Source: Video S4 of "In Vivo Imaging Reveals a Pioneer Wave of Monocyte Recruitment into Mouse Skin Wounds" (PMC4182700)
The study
The authors make a 4-mm full-thickness excisional wound in the scalp of anaesthetised mice and use two-photon intravital microscopy to follow fluorescent myeloid cells in the wound bed during the first hours after injury.

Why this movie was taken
It is part of the analysis of how ECFP+ cells behave in the deep skin layer at different times after wounding. The mouse is MacBlue×Cx3cr1gfp/+ (Csf1r-driven ECFP, plus GFP from the Cx3cr1 locus), imaged 210 min after injury. Cyan is ECFP, bright in monocytes; a small proportion of neutrophils express it weakly. Blue is second harmonic signal from collagen matrix and bone. Coloured lines are cell tracks from Imaris software; the paper does not explain their colour code. Single panel. According to the methods, stacks of 5 planes 3 µm apart were taken every 30 s. The printed clock runs from 0:00:00 to 0:11:29 over 24 frames. Scale bar 100 µm.

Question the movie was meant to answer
How do ECFP+ cells in the deep layer of the wound behave over several minutes at this time after injury, and do their paths show any pattern?

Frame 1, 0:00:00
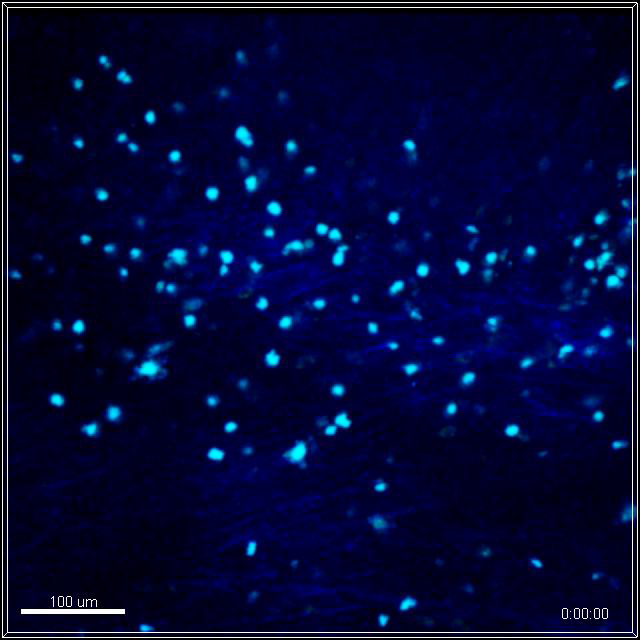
Three and a half hours after the scalp was excised, the deep layer of the wound already holds a dispersed population of Csf1r-driven ECFP+ leukocytes, with roughly a hundred visible across about 600 µm. Most of the bright ones are probably monocytes. From work in other wounds, monocytes leave the blood through inflamed venules in response to chemokines and damage signals, then crawl through the matrix by actomyosin-driven, amoeboid movement, where they can clear debris and become macrophages. Another movie of this study shows them gathered around leaking small vessels, so microhemorrhage is a second possible exit. Neutrophils usually arrive early too, and some of the faint cells could be weakly expressing neutrophils, although cells lying partly outside the thin imaged stack would also look dim.

Most bright cells are compact, about 8–12 µm across, and sit singly among the faint second-harmonic collagen fibres. A few are elongated, and one large, ragged cell with processes may be a dendritic cell or an activated monocyte, or several cells in contact. A resident macrophage is less likely, because in this reporter line most adult tissue macrophages lose ECFP while monocytes, many classical dendritic cells and Langerhans cells keep it (PMC4138162). Cells crowd together at one edge of the field, but no vessel or wound margin is labelled to explain it.

Position alone cannot tell whether these cells are arrested, wandering or migrating directionally. The next eleven minutes test this: a shared heading would suggest a common guidance cue, or channelling by collagen, whereas scattered headings would suggest local searching.

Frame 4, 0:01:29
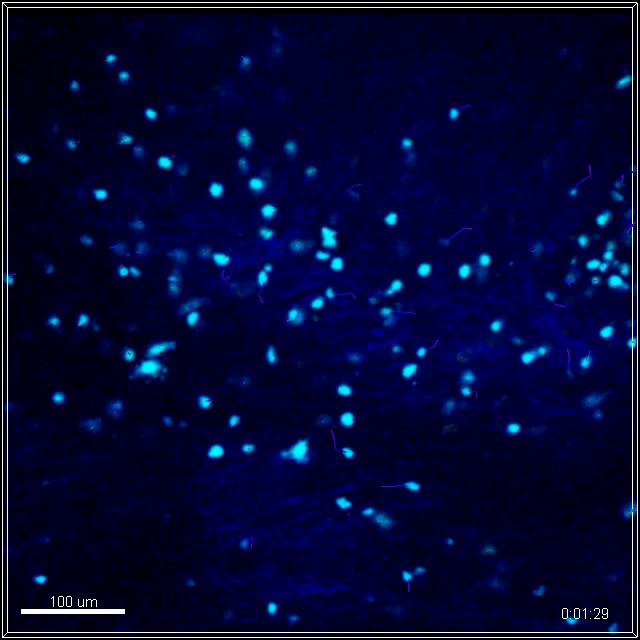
Part of the ECFP+ population is crawling quickly while much of the rest stays nearly in place, so the deep wound holds cells in different motility states. Several small cells advance about 20–30 µm in 90 s, roughly 15–20 µm/min. That suits low-adhesion amoeboid migration, with actin pushing the front and myosin squeezing the rear, and is quick for monocytes in tissue, so some could be weakly ECFP+ neutrophils.

Headings do not yet agree: several cells in the centre run one way, another near them runs the opposite way, and others move across these paths. Some routes roughly follow the collagen, but others cross it, so fibres alone do not set direction. Local searching fits best so far, though 90 s is too short to exclude weak guidance.

Many large, compact cells shift only a few micrometres, perhaps pausing or adhering. The ragged cell also stays put, while an elongated neighbour brightens beside it, favouring cells in contact. Other cells appear or fade, probably by moving through the thin stack.

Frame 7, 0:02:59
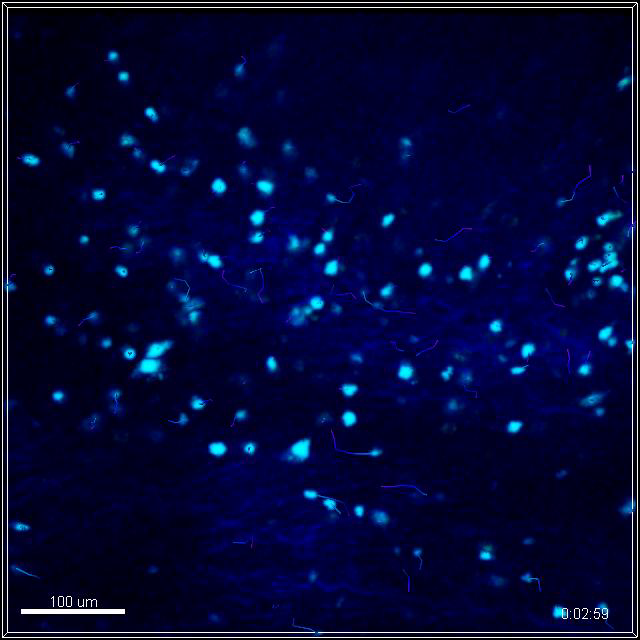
Fast ECFP+ cells keep crawling as individuals, but a loose common heading now shows: of 16 that cover more than 12 µm in these 90 s, 13 move with some component away from the crowded edge. In the lower centre, two cells travel that way almost in file for about 30–35 µm (over 20 µm/min), the second passing close to where the first had been. Roughly 40–50 µm away, another cell, having turned sharply earlier, holds a straight course in the opposite direction at about 18 µm/min. Both routes lie roughly along the collagen, so fibres may offer an easy axis, while something else, perhaps a weak chemical cue, favours one direction along it. The paired cells probably share a path, though one pair cannot show that one follows the other. Turns and opposite runs show that local searching continues.

Many large cells between them barely move, so tissue drift cannot explain the travel. One anchored cell stretches out a lobed process and then loses it within about 30 s, leaving a triangular body; this is probably cortical remodelling by an arrested cell, although a small neighbour at another depth could look the same. The elongated neighbour now abuts the ragged cell across a thin dark seam, which supports two cells in close contact. Several fast cells fade as their tracks end, probably leaving the thin stack.

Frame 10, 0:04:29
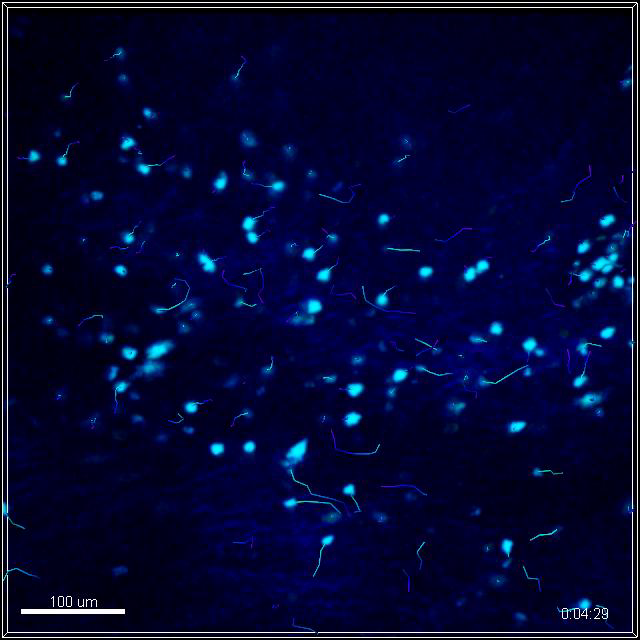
The single file breaks up. The leading ECFP+ cell turns obliquely and reaches the anchored cell with the triangular body, while the follower keeps straight at about 25 µm/min. A shared path therefore does not impose a shared decision. Below them, another cell moves just as fast across the fibre direction, so the matrix is probably open enough for amoeboid cells to push between bundles. Right of centre a second procession forms: one cell runs along the collagen to the edge of a large stationary cell, and another comes along much the same line about 60 µm behind, so converging routes are not confined to one pair.

The anchored cell elongates as the leader arrives, but contact is uncertain because the two may lie at different depths.

Some slower bright cells in the upper centre creep about 10 µm in roughly the same direction. A neighbour goes the opposite way and others stay put, so this is not drift. Among the fast cells, 11 of 17 still head away from the crowded edge, a loose bias with many exceptions.

The ragged cell dims abruptly while its elongated partner stays bright, confirming separate cells. ECFP is too stable for reporter shut-off, so the cell probably shifted in depth, although rupture cannot be excluded.

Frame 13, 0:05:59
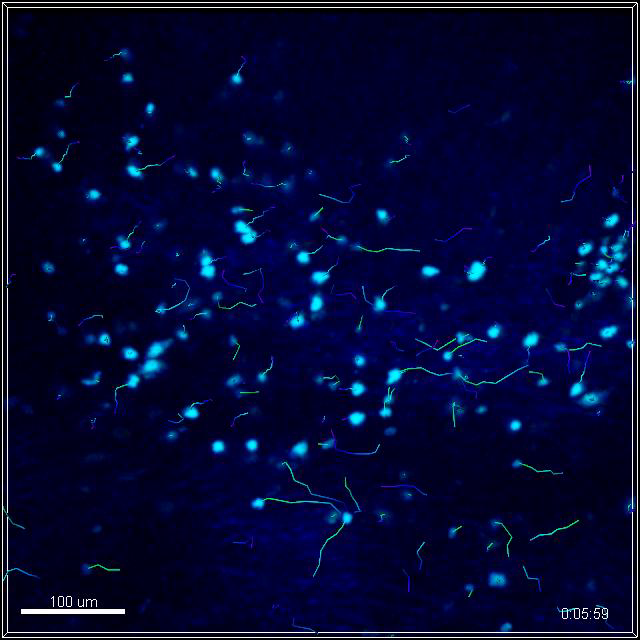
ECFP+ cells now pass along a common route right of centre. The first runner reaches the large stationary cell and its outline merges with it, while the second passes where the first had been about two and a half minutes earlier. On the far side of the large cell, three small cells stand in line and move about 20 µm across the fibres. These could be earlier users of the same route, though identity cannot be followed past the large cell; a gap in the matrix or a local cue would explain the line.

The loose common heading continues. At least six cells, in separate parts of the field, crawl roughly along the collagen away from the crowded edge, several at about 20 µm/min, and the former follower keeps that course. Neighbouring anchored cells barely shift, or move slightly the other way, so drift cannot explain it. A few cells still run the opposite way and others cross the fibres: probably a weak directional bias on top of local searching. Fibres could supply the axis but not the preferred direction, which may need a chemical cue, unseen here.

The former leader's signal is lost beside the anchored cell, which becomes compact again; the elongation was brief and may partly have been overlap. Elsewhere, two bright cells close up into one outline, suggesting contact or stacking in depth.

The ragged cell brightened again within 30 s, which argues against rupture and favours a depth shift.

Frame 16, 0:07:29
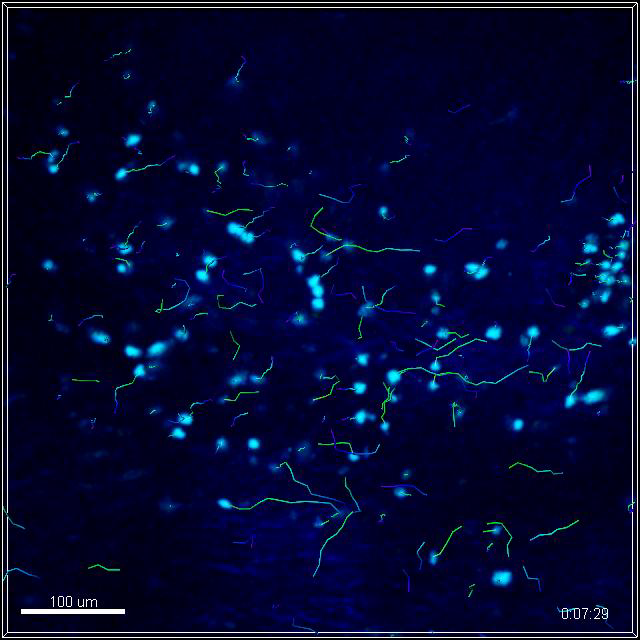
The bias of fast ECFP+ cells away from the crowded edge is clear here, 12 of 15, but each still steers for itself. The former follower holds its course at about 20 µm/min, while one cell in the upper centre turns sharply and heads toward the crowd, close to a cell going the opposite way. Another crosses obliquely at similar speed. A weak cue on top of individual search still fits best.

The shared route right of centre now branches. The second runner, instead of going on to the large stationary cell, turns off across the fibres, and a third cell converges on the same turn-off within about 20 µm of it. On the other side of the large cell the small cells in line go on across the fibre direction one after the other. Repeated use of the same short stretches suggests a local gap in the matrix or a local cue, though following is not shown.

Slow cells also make contacts: one creeps up to an elongated body that resolves into two, giving a row of three. Thirty seconds is too fast for cytokinesis, so these were probably overlapping cells.

Several stationary cells, including the anchored one, fade in place while others brighten, and the collagen pattern no longer matches that of the start although it has not shifted sideways as a whole. The imaged layer is therefore sliding slowly through the tissue in depth, so these cells have not necessarily departed.

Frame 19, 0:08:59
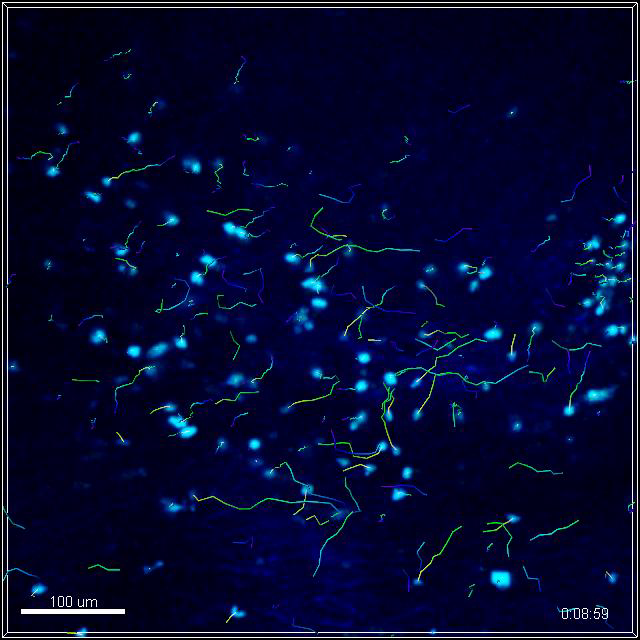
The loose bias away from the crowded edge persists, but ECFP+ cells now converge as well as disperse. The former follower advances about another 30 µm, reaching the area of a dim cell, where its signal is lost. Several others take similar headings at 15–23 µm/min, including two that leave the same spot and diverge. Against them, two cells in the lower centre run toward the crowd.

The route beside the large stationary cell is used again: one cell emerges from it and continues across the fibres while another advances behind. That strengthens the case for a gap in the matrix, though a local cue or trail could also explain it. The emerging cell ends about 15 µm from one of the counter-runners; whether they interact is unknown.

Slow cells also rearrange: the row of three bunches up, while a clump nearer the crowd spreads into three. Their contacts are therefore probably loose rather than stable. New cells appear along the previously sparse lower margin, entering from the side or from another depth.

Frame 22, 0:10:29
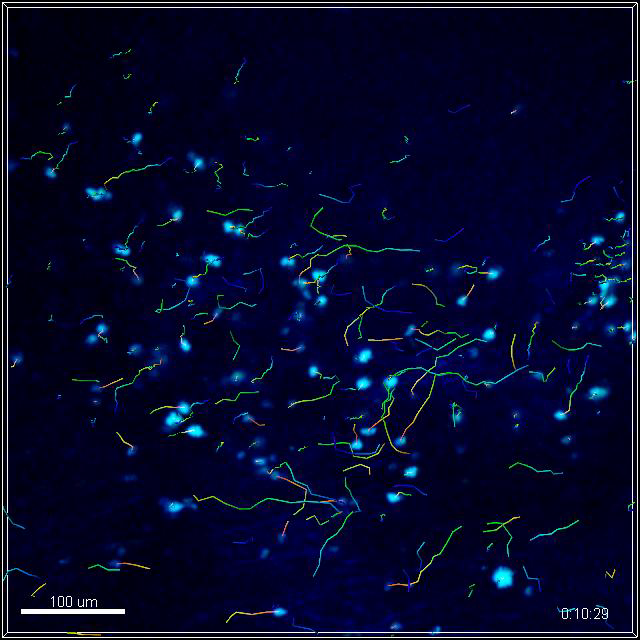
The route beside the large stationary ECFP+ cell now splits. Its second user leaves obliquely away from the crowded edge, while the first curves toward that edge before its signal is lost. A gap could still explain the shared stretch, but the split weakens the idea that one cell follows a lasting trail from the other.

The outward bias is now nearly gone: 9 of 16 fast cells head away from the crowd and 7 toward it. On one side, a lower-centre cell turns sharply and covers about 35 µm away from the crowd, and two nearer the lower margin travel about 30 µm that way. On the other, one of the fastest cells crawls toward the crowd at about 27 µm/min. Any field-wide cue is weak by now, or read differently by individual cells.

Contacts form as well as break. A migrating cell in the upper left reaches a slower one and the pair stays together, perhaps adhering, while the trio nearer the crowd spreads apart. The elongated cell joins its ragged partner in fading, and stationary cells across the field dim together with the collagen signal. This fits the imaged layer moving on, or a general loss of signal, better than cells leaving.

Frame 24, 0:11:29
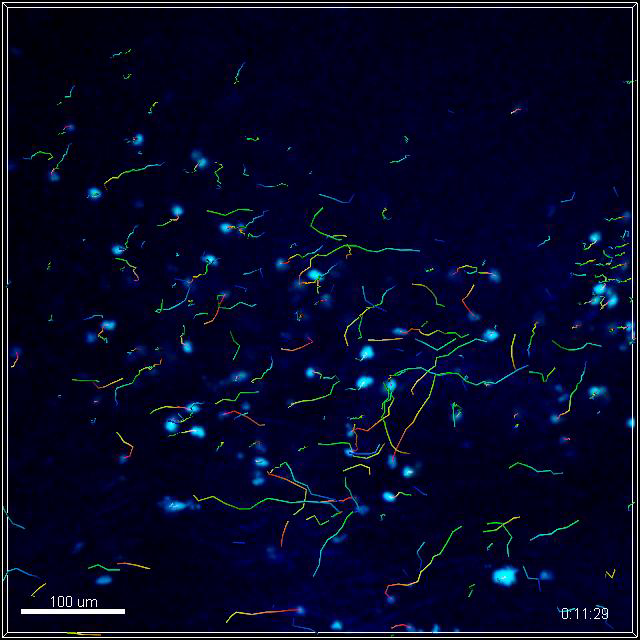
The deep ECFP+ population ends the movie as it began, with fast, individually steering cells among nearly arrested ones. Over the last minute fast cells split evenly, 11 away from the crowded edge and 10 toward it. One lower-centre cell covers about 22 µm away from the crowd, but a cell along the lower margin crawls about 20 µm toward it. Another, right of centre, swings through roughly a right angle to head back that way, and a third crosses the collagen obliquely at similar speed. The outward bias was thus real but temporary, and no stable field-wide gradient is demonstrated.

The second user of the shared route turns again and ends about 20 µm from another migrating cell. Reused stretches followed by separate turns still suit permissive gaps plus local cues better than trail following.

The crowd has thinned, and its cells have crept toward the field edge nearly in parallel, which looks like local tissue movement rather than migration.

The upper-left pair now shows one compact outline, so overlap or departure in depth is as likely as adhesion. Fewer cells look bright, but the collagen signal has also fallen by about a third and its pattern has changed, so this cannot be read as loss of monocytes. Bright stationary cells shift only a few micrometres, perhaps held by adhesion or local signals; eleven minutes cannot show whether they are becoming macrophages.

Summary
Three and a half hours after injury, the deep wound holds scattered Csf1r-driven ECFP+ leukocytes, probably mostly monocytes, in at least two motility states. From 0:01:29, fast cells crawl individually, mostly at about 15–25 µm/min, as expected of low-adhesion amoeboid movement, while compact neighbours shift only a few micrometres. This difference excludes tissue drift as the cause of the travel.

At 0:02:59 two cells move nearly in file; by 0:04:29 the leader has turned off while the follower continues. From 0:02:59 to 0:08:59 more fast cells head away from the crowded edge than toward it (13 of 16 at 0:02:59, 12 of 15 at 0:07:29); by 0:10:29 the bias is nearly gone and by 0:11:29 headings are even. Right of centre, cells use a common route along the collagen from 0:04:29 to 0:07:29, some turning off it. Small cells move in line across the fibres beyond a large stationary cell from 0:05:59 and split at 0:10:29. Collagen probably permits and partly aligns movement, while each cell steers locally. Slow cells touch and separate. The imaged layer slides in depth throughout, so stationary cells fading or appearing need not have left or arrived, and late dimming affects collagen and ECFP alike.

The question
The movie answers largely. Many deep ECFP+ cells actively migrate, some covering over 100 µm, while others stay nearly still. In the companion movie at 30 min, only about a dozen objects are visible and none travels more than 25 µm, so this motility is probably acquired with time after injury, although each time is one movie. Individual paths are often persistent. Headings differ, but of 35 paths with net travel above 40 µm, 26 point away from the crowded edge: a real but loose bias, lost in the last two and a half minutes. Locally, separate cells use the same stretches and then diverge, as in the file at 0:02:59 and right of centre from 0:04:29 to 0:10:29. This suggests permissive routes or local cues, without proving that cells follow one another. Over the whole field, path reuse was not clearly more frequent than among randomly shifted paths. The wound centre and vessels are not identified, so homing cannot be judged. Depth losses truncate tracks, and weakly expressing neutrophils may be among the fast cells.

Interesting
1. Routes are reused after delays. By 0:05:59 a cell right of centre retraces another's course about two and a half minutes later, and by 0:11:29 a late lower-centre track runs close to the former leader's path. Matrix gaps, a hidden vessel or a deposited trail could explain this. Skin neutrophils are reported not to follow predetermined tissue paths (PMC9038224), so a true shared route would be notable. Confidence is high for the individual overlaps, low that they exceed chance, and low for cause. Test with labelled vessels, deeper stacks and more fields compared with randomised tracks.

2. Fast and nearly arrested cells lie side by side, and the fast ones look smaller (median area about 66 against 83 µm², a difference that remains among bright cells). They could be neutrophils and monocytes, or monocytes rounded and polarised for crawling beside others spread by adhesion. Some fast cells are as bright as stationary ones, which argues against all being weakly expressing neutrophils. Speed alone does not decide: in inflamed skin elsewhere monocytes averaged 4–6 µm/min and neutrophils 3–4 µm/min (PMC11971313). Confidence is high for the behaviour, low for identity. Test with a Ly6G reporter or antibody, the Cx3cr1-GFP signal analysed per cell, and integrin blockade.

3. The crowd at the field edge moves nearly as a block, about 7 µm in three minutes toward the edge from 0:05:59 to 0:08:59, opposite to the bias of the fast cells, and it thins by 0:11:29. It could mark a retention site, a damage focus or a vessel exit carried by locally deforming tissue. Confidence is high for the parallel creep, low for the nature of the crowd, because cells there also leave the field and the imaged layer. Test by centring the field there, with vascular and dead-cell dyes and photoconversion.

